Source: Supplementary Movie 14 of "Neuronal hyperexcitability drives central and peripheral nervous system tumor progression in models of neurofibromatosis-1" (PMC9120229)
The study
The authors culture neurons from mice carrying different germline Nf1 mutations, record their activity with multi-electrode arrays and calcium imaging, and test how drugs acting on activity, HCN channels or RAS affect it and the factors the neurons secrete.

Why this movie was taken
It is the after-tetrodotoxin (TTX, 1 µM, a drug that blocks neuronal activity) recording of primary dorsal root ganglion (DRG) sensory neuron cultures from Nf1+/neo mice (one Nf1 copy inactivated by a neomycin cassette). Movie 13 is the before-treatment recording; Movie 15 is after lamotrigine. Cells from postnatal day 4–10 mice, about 10 days in culture, are loaded with the calcium dye Fluo-8 (brighter when calcium rises), shown in greyscale. Single panel, wide-field, ×10 objective. Images were acquired at 15 Hz over 1 × 1 mm; the movie's playback rate, any frame skipping and any cropping are not stated. No clock, scale bar or label is visible in the frames supplied.

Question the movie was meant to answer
What calcium activity do Nf1+/neo DRG cultures show after TTX, compared with before treatment?

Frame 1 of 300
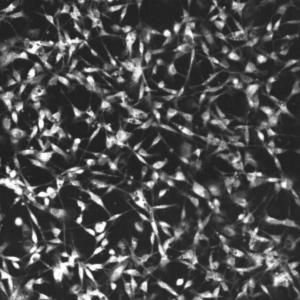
This is a mixed sensory ganglion culture. DRG neurons, normally rounded cells that carry touch, pain and temperature signals, share the dish with many slender bipolar cells, probably Schwann cells with some fibroblasts. Because Fluo-8 loads all of them, the rounder, larger somata scattered among the spindles are only likely neurons, and the thin processes linking cell clusters may be neurites or glial extensions.

In a neuron, voltage-gated sodium channels drive the spike, the depolarisation opens calcium channels, and the calcium that enters brightens the dye until pumps and buffers clear it. TTX plugs most of those sodium channels, although DRG neurons are known also to express the resistant Nav1.8 and Nav1.9, so some firing could survive. These cells have one inactivated copy of Nf1, whose product, neurofibromin, restrains RAS and, in other work, influences excitability. The test is whether their calcium events depend on TTX-sensitive spiking.

At this moment the culture is dense and retains dye in intact-looking cells, some with dark, vacuole-like inclusions. Their unequal brightness cannot be read as activity, since dye loading, cell thickness and focus also set it; a single frame gives only the baseline against which any transient must rise.

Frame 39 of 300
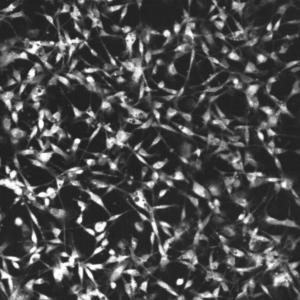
The culture is mostly quiet, but one cell already gives a calcium pulse under TTX. Just above the centre of the field, the thin neck joining a large vacuole-bearing cell to a brighter knobby one brightens by roughly a fifth, peaks near frame 28 and has mostly faded again now, while the big cell's body barely changes. The rise stays within that stretch, so calcium is probably released or admitted locally, either in a flattened cell lying there or in one process. The likely neuronal somata show no comparable rise and fall.

A rise and fall without lasting movement is what a real calcium transient should look like. TTX should block most sodium spikes, so store release or a non-spiking calcium channel is the simpler source; in zebrafish ganglia, satellite glia make isolated spontaneous calcium transients that depend on the stretch-gated channel Piezo1 [PMC10564127]. A neuronal process firing through TTX-resistant sodium channels is not excluded, since Fluo-8 does not tell cell types apart.

The quiet elsewhere fits block of spiking, but does not prove it, because many sensory neurons rest silently without stimulation. The brightest rounded cells are also near the limit of the display, where a small rise would be hidden.

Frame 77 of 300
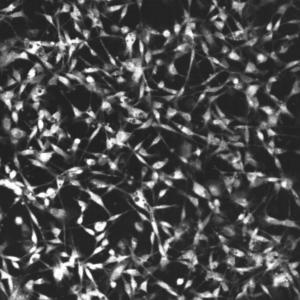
The culture stays largely at rest, with one more small calcium pulse. A dim, blurred cell lying in the gap near the upper left corner brightens by about a third of its own weak signal, peaks near frame 55 and is back near baseline now. Its neighbours do not follow, so this is one cell's own event rather than a network burst. The cell is flat or out of focus and cannot be typed; its slow, smooth time course suits glial or fibroblast calcium release as well as a neuron.

The likely neuronal somata show no clear rise and decay, and no group of cells brightens together. A rounded cell in the upper field changes brightness at its edges because its body shifts by a few micrometres, not because its calcium rises.

The steady baseline in most cells says something beyond missing spikes. TTX does not stop the calcium pumps, and a culture losing calcium control would be expected to brighten broadly; it does not. In other preparations, Schwann cells can raise calcium through ATP receptors and internal stores without sodium channels, a route TTX leaves open.

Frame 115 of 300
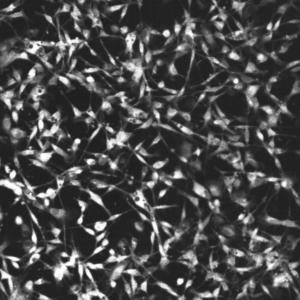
The culture is at its quietest in this interval. The neck beside the large vacuole-bearing cell, which pulsed earlier, shows only a weak, broad swell around frame 90, and no likely neuronal soma shows a clear rise and decay. The large bright rounded one among the spindle cells keeps its signal while its outline becomes rounder; it is near the limit of the display, so its steadiness is weaker evidence than that of dimmer cells.

The continued quiet bears on what TTX leaves working. It does not directly block HCN channels, which pass a depolarising current near rest, or the low-threshold T-type calcium channels that some DRG neurons are known to carry. Any remaining depolarisation is therefore probably too small, or in too few cells, to admit calcium this dye can report. Subthreshold voltage changes could continue unseen, so quiet calcium does not mean an inactive membrane.

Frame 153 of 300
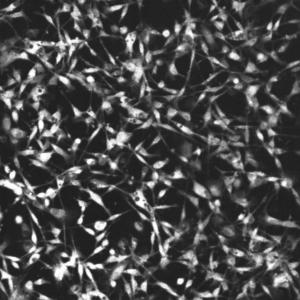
Several separate cells raise calcium in this interval, although TTX is present. A spindle-shaped cell in the upper left, below the bright horizontal strand, starts to brighten near frame 115, gains roughly 30% and is near its peak now. The neck above the centre of the field gives another pulse, also peaking now, and a small spot on the edge of a cell near the top lights up briefly. The dim blurred cell near the upper left corner shows a weaker second bump around frame 140.

These rises are far apart, start at different times and recruit no neighbours. Dissociated DRG neurons are generally thought to form few synapses, and here there is no sign of a shared driver; each cell seems to run its own calcium cycle. The spindle shape and a climb over some thirty frames suit a Schwann cell or fibroblast using internal stores or non-spiking channels. TTX-resistant sodium channels are the main neuronal alternative: in cultured pig DRG neurites grown in NGF, they carried calcium signals by themselves in 13 of 14 cases [PMC4583387].

The rounded, likely neuronal somata hold their signal. TTX does not restore neurofibromin, so altered RAS signalling could persist in every cell whether or not it is active.

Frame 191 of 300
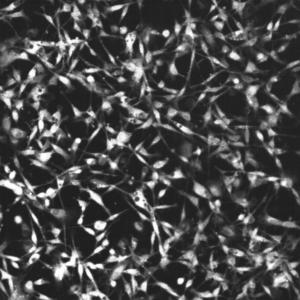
The active cells now clear their calcium. The spindle-shaped cell in the upper left begins a slow decline from its peak, the neck above the centre of the field falls back to baseline within about twenty frames, and the bright spot at the edge of a cell near the top fades. A new pulse is starting in that neck as the interval ends, so it is a repeating source rather than a single event.

The slow fall in the spindle cell fits pumps and buffers removing calcium after a prolonged release or entry, rather than after one brief spike. Its neighbours hold their baselines, which argues against a signal spreading through gap junctions or released ATP.

The likely neuronal somata show no clear transient. In neurons generally, activity-driven calcium entry can promote vesicle release and, through calcium-sensitive kinases, gene expression. If TTX is holding these cells below spike threshold, that drive to secretion is probably reduced, while basal secretion and RAS signalling could continue. The movie measures neither, so this is only a possible link to the secreted factors in the study.

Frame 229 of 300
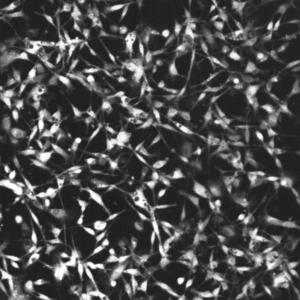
The two active cells complete their calcium events. The neck above the centre of the field peaks again near frame 197 and recovers, its latest pulse about 45 frames after the one before. The spindle-shaped cell in the upper left finishes its long decay and ends dimmer than before it rose. A full rise and return makes both real transients, and shows that calcium clearance works under TTX.

Repeated pulses at irregular gaps in one spot suggest store release that refills and fires again, but the movie does not report the source. No clear transient appears in a likely neuronal soma and nothing passes between neighbours. One isolated rounded cell near the left edge shifts slightly without brightening, so it is probably just loosely attached rather than active.

The neuronal quiet still fits TTX blocking the spikes that would open calcium channels, but this recording alone cannot show that the neurons remain able to respond. In other calcium-imaging work, raising potassium depolarises neurons directly and opens their calcium channels even in TTX; that would identify the excitable cells here.

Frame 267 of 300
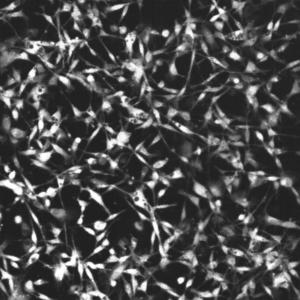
The largest calcium rise so far now occurs under TTX. A slender, V-shaped pair of lobes in the crowded group near the upper right nearly doubles its brightness: both lobes start together near frame 255, approach a plateau within about ten frames and stay bright. They may be one elongated cell or two touching cells, which would probably need to share calcium or a trigger to rise so closely together. Cells immediately around them hold their baselines.

The neck above the centre of the field also begins another pulse near the end, far from the lobes.

The slender shape suggests a Schwann cell or fibroblast. If so, the rise probably comes from internal stores or from channels that do not need sodium spikes, a route TTX leaves open. A small bipolar neuron firing through resistant sodium channels remains possible, because Fluo-8 does not identify cell type.

This does not contradict block of ordinary neuronal spiking, but it is an unusually large calcium load, and no recovery is seen yet.

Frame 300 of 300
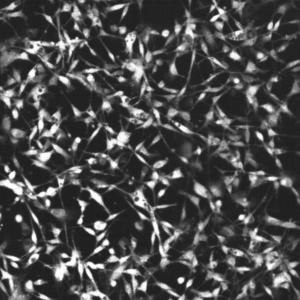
The culture ends with one source recovering and one still loaded. The neck above the centre of the field peaks near frame 274, its strongest pulse, and returns to baseline. The bright V-shaped lobes near the upper right show no clear decay and recruit no neighbours, so their rise cannot be called a completed transient; part of them is near the limit of the display, which could hide small fluctuations on the plateau.

A level held this long after one brief spike would be unusual, so sustained entry or store release is more likely, as known in glia and fibroblasts; repeated TTX-resistant firing is not excluded. Injury to that cell is another possibility, though it keeps its shape and dye.

Over the whole recording, TTX leaves a sparse set of independent calcium events, mostly in slender or flat cells, and no clear transient in a likely neuronal soma. That fits neuronal calcium entry depending largely on TTX-sensitive spikes while other routes persist. The elapsed time is uncertain: several cell bodies have moved 5–8 µm, rather fast for the 20 seconds that unskipped frames would give, so several minutes is more plausible.

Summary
This culture mixes likely DRG neurons with many spindle-shaped cells, probably Schwann cells and fibroblasts, all loaded with Fluo-8. In a neuron, sodium-channel spikes open calcium channels, and the calcium that enters brightens the dye until pumps and buffers clear it. TTX blocks most of those sodium channels but spares Nav1.8, Nav1.9 and store release. Most cells stay steady, and no likely neuronal soma shows a clear rise and decay, but a few cells remain active. A thin neck beside a large vacuole-bearing cell above the centre pulses near frames 28, 153, 197 and 274, with a weak swell near 90. A dim cell near the upper left corner pulses near frame 55 and more weakly later. A spindle-shaped cell in the upper left rises from frame 115, peaks near 150 and recovers by 229. A slender V-shaped pair of lobes near the upper right nearly doubles in brightness from frame 255 and stays bright to the end. These events start independently and recruit no neighbours. Several cell bodies move 5–8 µm, so the recording probably spans minutes rather than 20 seconds.

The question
After TTX, these Nf1+/neo cultures keep sparse, mostly slow, unsynchronised calcium events. Judged by the same measure, the before-treatment recording (Movie 13) shows about 18 clear rises at 14 places, including two cells that pulse briefly and repeatedly, one of them about 16 times. The TTX recording shows about 9 at 5 places and no such train; the lamotrigine recording (Movie 15) shows none of that size. Activity is therefore lower after TTX, but not abolished. The direction fits spontaneous calcium entry depending partly on TTX-sensitive spiking. The fields do not match, each condition is one movie, and neurons are not marked, so the size of the effect and the cell types stay uncertain. Rises in the brightest cells, near the display limit, could be hidden. This genotype alone cannot show what Nf1 loss contributes.

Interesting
The neck above the centre pulses repeatedly under TTX, at gaps of about 45 to 75 frames, with little change in the cell body beside it. This could be store-driven oscillation in a glial cell or fibroblast, a stretch-gated channel such as Piezo1, which drives isolated transients in zebrafish satellite glia [PMC10564127], or a neurite using TTX-resistant sodium channels [PMC4583387]. I am sure of the pulses, not of the cell. Thapsigargin, GsMTx4, a Nav1.8 blocker and staining for S100 and a neuronal marker afterwards would separate these.

The V-shaped lobes near the upper right rise together from frame 255 and do not recover. This could be sustained store release or entry, coupling between two touching cells, or local injury. I am sure of the rise, unsure whether it is one cell or two. A longer recording, a gap-junction blocker and a viability dye would test it.

A few cells keep dark inclusions throughout, and the large cell beside the pulsing neck appears to gain some late (frames 229 to 300). These may be vacuoles, lipid droplets or phagocytosed debris; RAS-driven macropinocytosis is a speculative alternative. I am sure that inclusions persist, less sure of the gain, which focus change could mimic. Fluorescent dextran uptake, lipid and lysosome dyes, and wild-type cultures would test this.

